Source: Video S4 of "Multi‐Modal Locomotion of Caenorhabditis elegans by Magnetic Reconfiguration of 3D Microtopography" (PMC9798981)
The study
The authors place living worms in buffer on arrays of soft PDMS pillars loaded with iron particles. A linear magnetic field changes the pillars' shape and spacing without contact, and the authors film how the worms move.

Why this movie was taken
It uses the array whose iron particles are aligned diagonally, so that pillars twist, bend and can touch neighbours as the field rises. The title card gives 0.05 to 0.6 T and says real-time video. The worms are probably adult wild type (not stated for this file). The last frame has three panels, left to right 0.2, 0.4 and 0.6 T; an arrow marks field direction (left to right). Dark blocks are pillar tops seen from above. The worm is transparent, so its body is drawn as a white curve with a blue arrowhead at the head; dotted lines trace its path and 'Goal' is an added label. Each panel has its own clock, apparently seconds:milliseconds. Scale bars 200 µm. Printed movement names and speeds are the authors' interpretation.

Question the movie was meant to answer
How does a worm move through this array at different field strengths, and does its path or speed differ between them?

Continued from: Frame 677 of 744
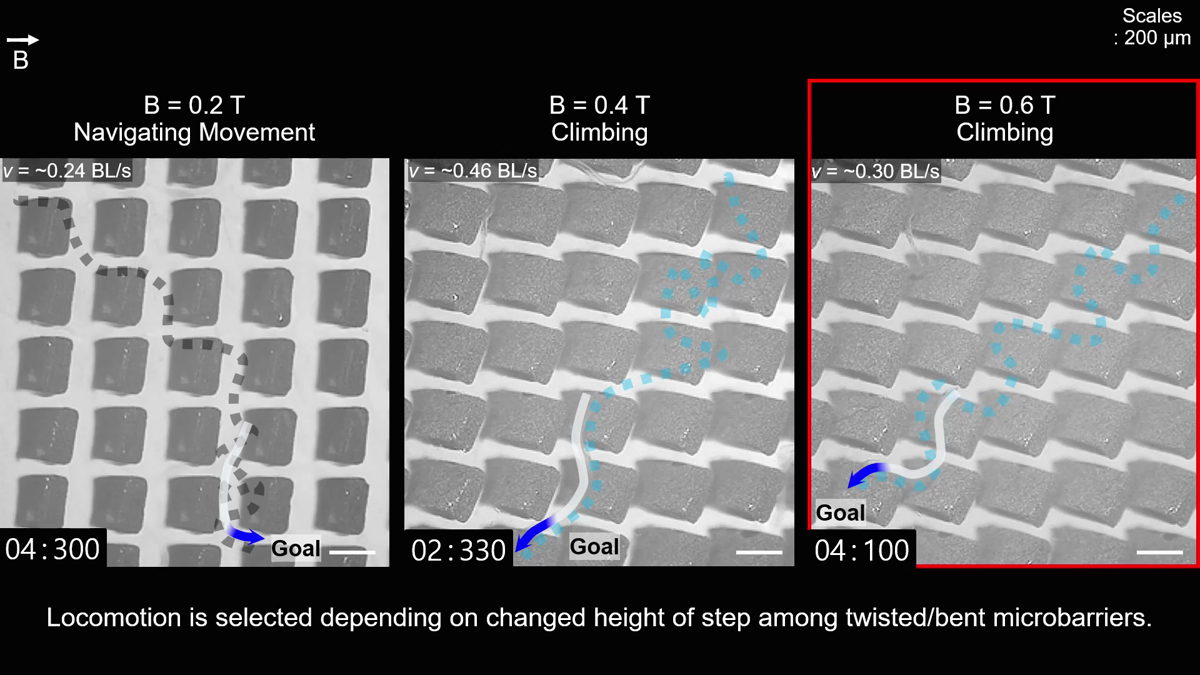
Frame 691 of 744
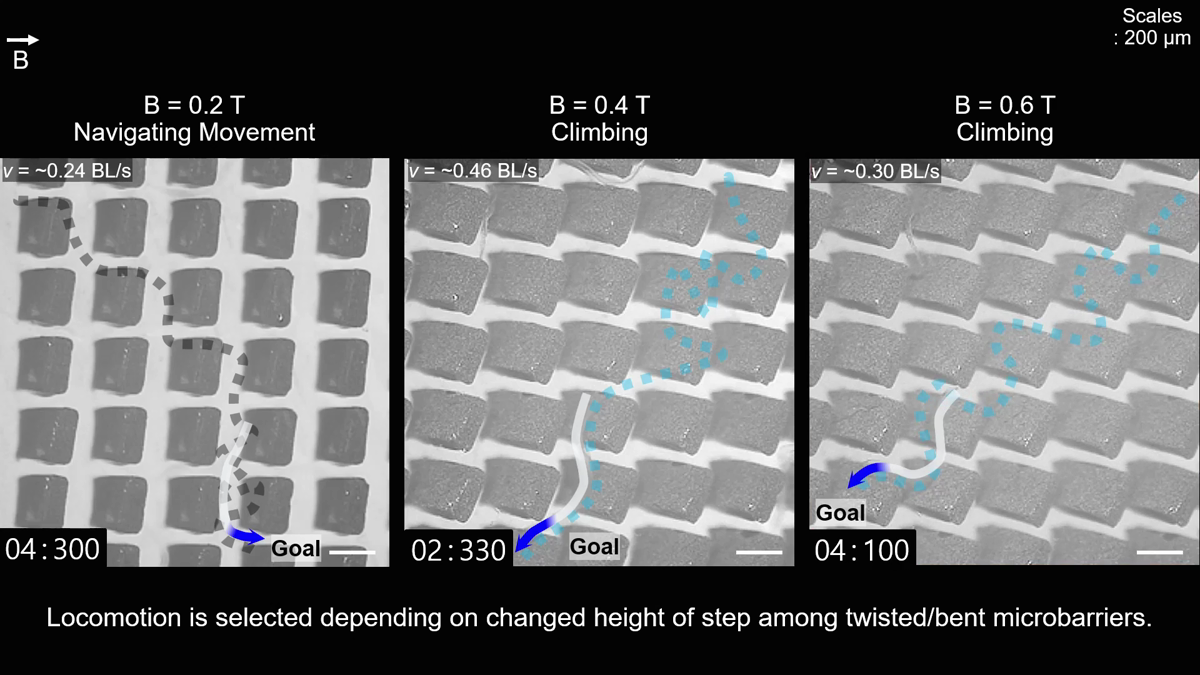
None of the three worms moves over this interval: their outlined bodies, routes and clocks are unchanged, so this is still the held end comparison and says nothing new about motor activity.

Side by side, the panels separate two questions. Gait follows the array: the worm at 0.2 T threads open cross-lanes, as did a second animal there, while both tracked worms on joined rows cross them, probably because the body bends wherever a passable route remains. Speed does not follow so simply. The pillar tops at 0.4 and 0.6 T look much alike from above, yet the worm at 0.4 T covered a similar net distance in 2.33 s against 4.1 s. The second worm at 0.2 T also moved roughly twice as fast as the timed one, so animals in a single field differ as much as the fields appear to. Unseen step height or tilt could alter traction, as the authors' caption implies for gait, but different arousal, size or vigour would serve as well. Repeated runs and measured heights would be needed to decide.

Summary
The worms move by active undulation, and the array determines where their bends can push. Body-wall muscle passes bends tailward, probably under B-type motor drive reinforced by proprioception, while pillar edges limit slip.

At 0.2 T (frames 159–285; clock 4.3 s), the worm threads open lanes with its bends against pillar flanks, then slows in one cross-lane (frames 215–285), where it bends at about 1.5 Hz and slips. At 0.4 T (about frames 379–445; 2.33 s), the worm sweeps its head out of a hook and crosses joined rows, gaining about 0.7 mm per wave of roughly 1.1 s. At 0.6 T (about frames 541–659; 4.1 s), the worm opens a U-bend and follows a regular staircase, gaining about 0.46 mm per wave of 1.3 s, its rear nearly repeating the front's bends.

These bends argue against drift. Neither neurons nor step height are visible here, so motor circuit roles and true climbing are inferred. The animals are held between runs and after frame 661, which reveals nothing about their behaviour.

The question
The movie answers partly. Path clearly differs: the worm threads open lanes at 0.2 T, as does a second animal (frames 201–251), whereas both others cross joined rows near the seams, mixing this with short lane runs. Pale body over whole closed rows supports climbing. In the authors' side view of such an array, posts lean with the field until they touch, and the drop between crests shrinks from the full post height to roughly a third of it. Crossing through a notch at the seam is therefore as likely as crossing the highest part of the tops.

In these runs speed also differs. Each run's frame count matches its clock at about 30 frames per second, and the head moved 1.3, 1.5 and 1.5 mm, giving 0.31, 0.64 and 0.37 mm/s at 0.2, 0.4 and 0.6 T. The cause is open. The second worm at 0.2 T reached about 0.7 mm/s, so one timed worm per field cannot separate geometry from individual vigour. Field strength alone is an unlikely cause: on the authors' pairwise array the printed speeds fall over the same three fields (0.21, 0.11, 0.09 BL/s). 0.05 T is not shown.

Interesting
1. At 0.6 T, the worm repeats nearly the same pose one row and one column on, about every 40 frames; at 0.4 T each wave spans two rows. Pillar edges may set the bends through proprioception, or each worm's own wave may happen to match the spacing. The repetition is fairly certain, its cause is not. Vary pillar pitch and test *trp-4* mutants, whose body bends are abnormally deep because the stretch-sensing neuron DVA is impaired (PMC4281349).

2. At 0.2 T, the worm bends fastest where it gains least. Its 1.5 Hz rhythm and slow advance resemble free swimming in buffer (PMC2430527), as if a straight lane gave too little to push against. The rhythm and slowing are fairly certain; brief touch-evoked reversals are not excluded. Track head direction, image calcium in AVA and A-type neurons, and compare touch-insensitive *mec-4* mutants.

3. Both row-crossing worms start with the front curled back, then run against the field axis. At 0.4 T the looped early path records wide head swings while the trunk keeps advancing, perhaps a search for a foothold. Direction is weak evidence from two animals, and magnetic sensing in worms has failed careful replication (PMC9985618). Repeat with side-view imaging, reversed field and seam directions, and nonmagnetic replicas with the same shape.

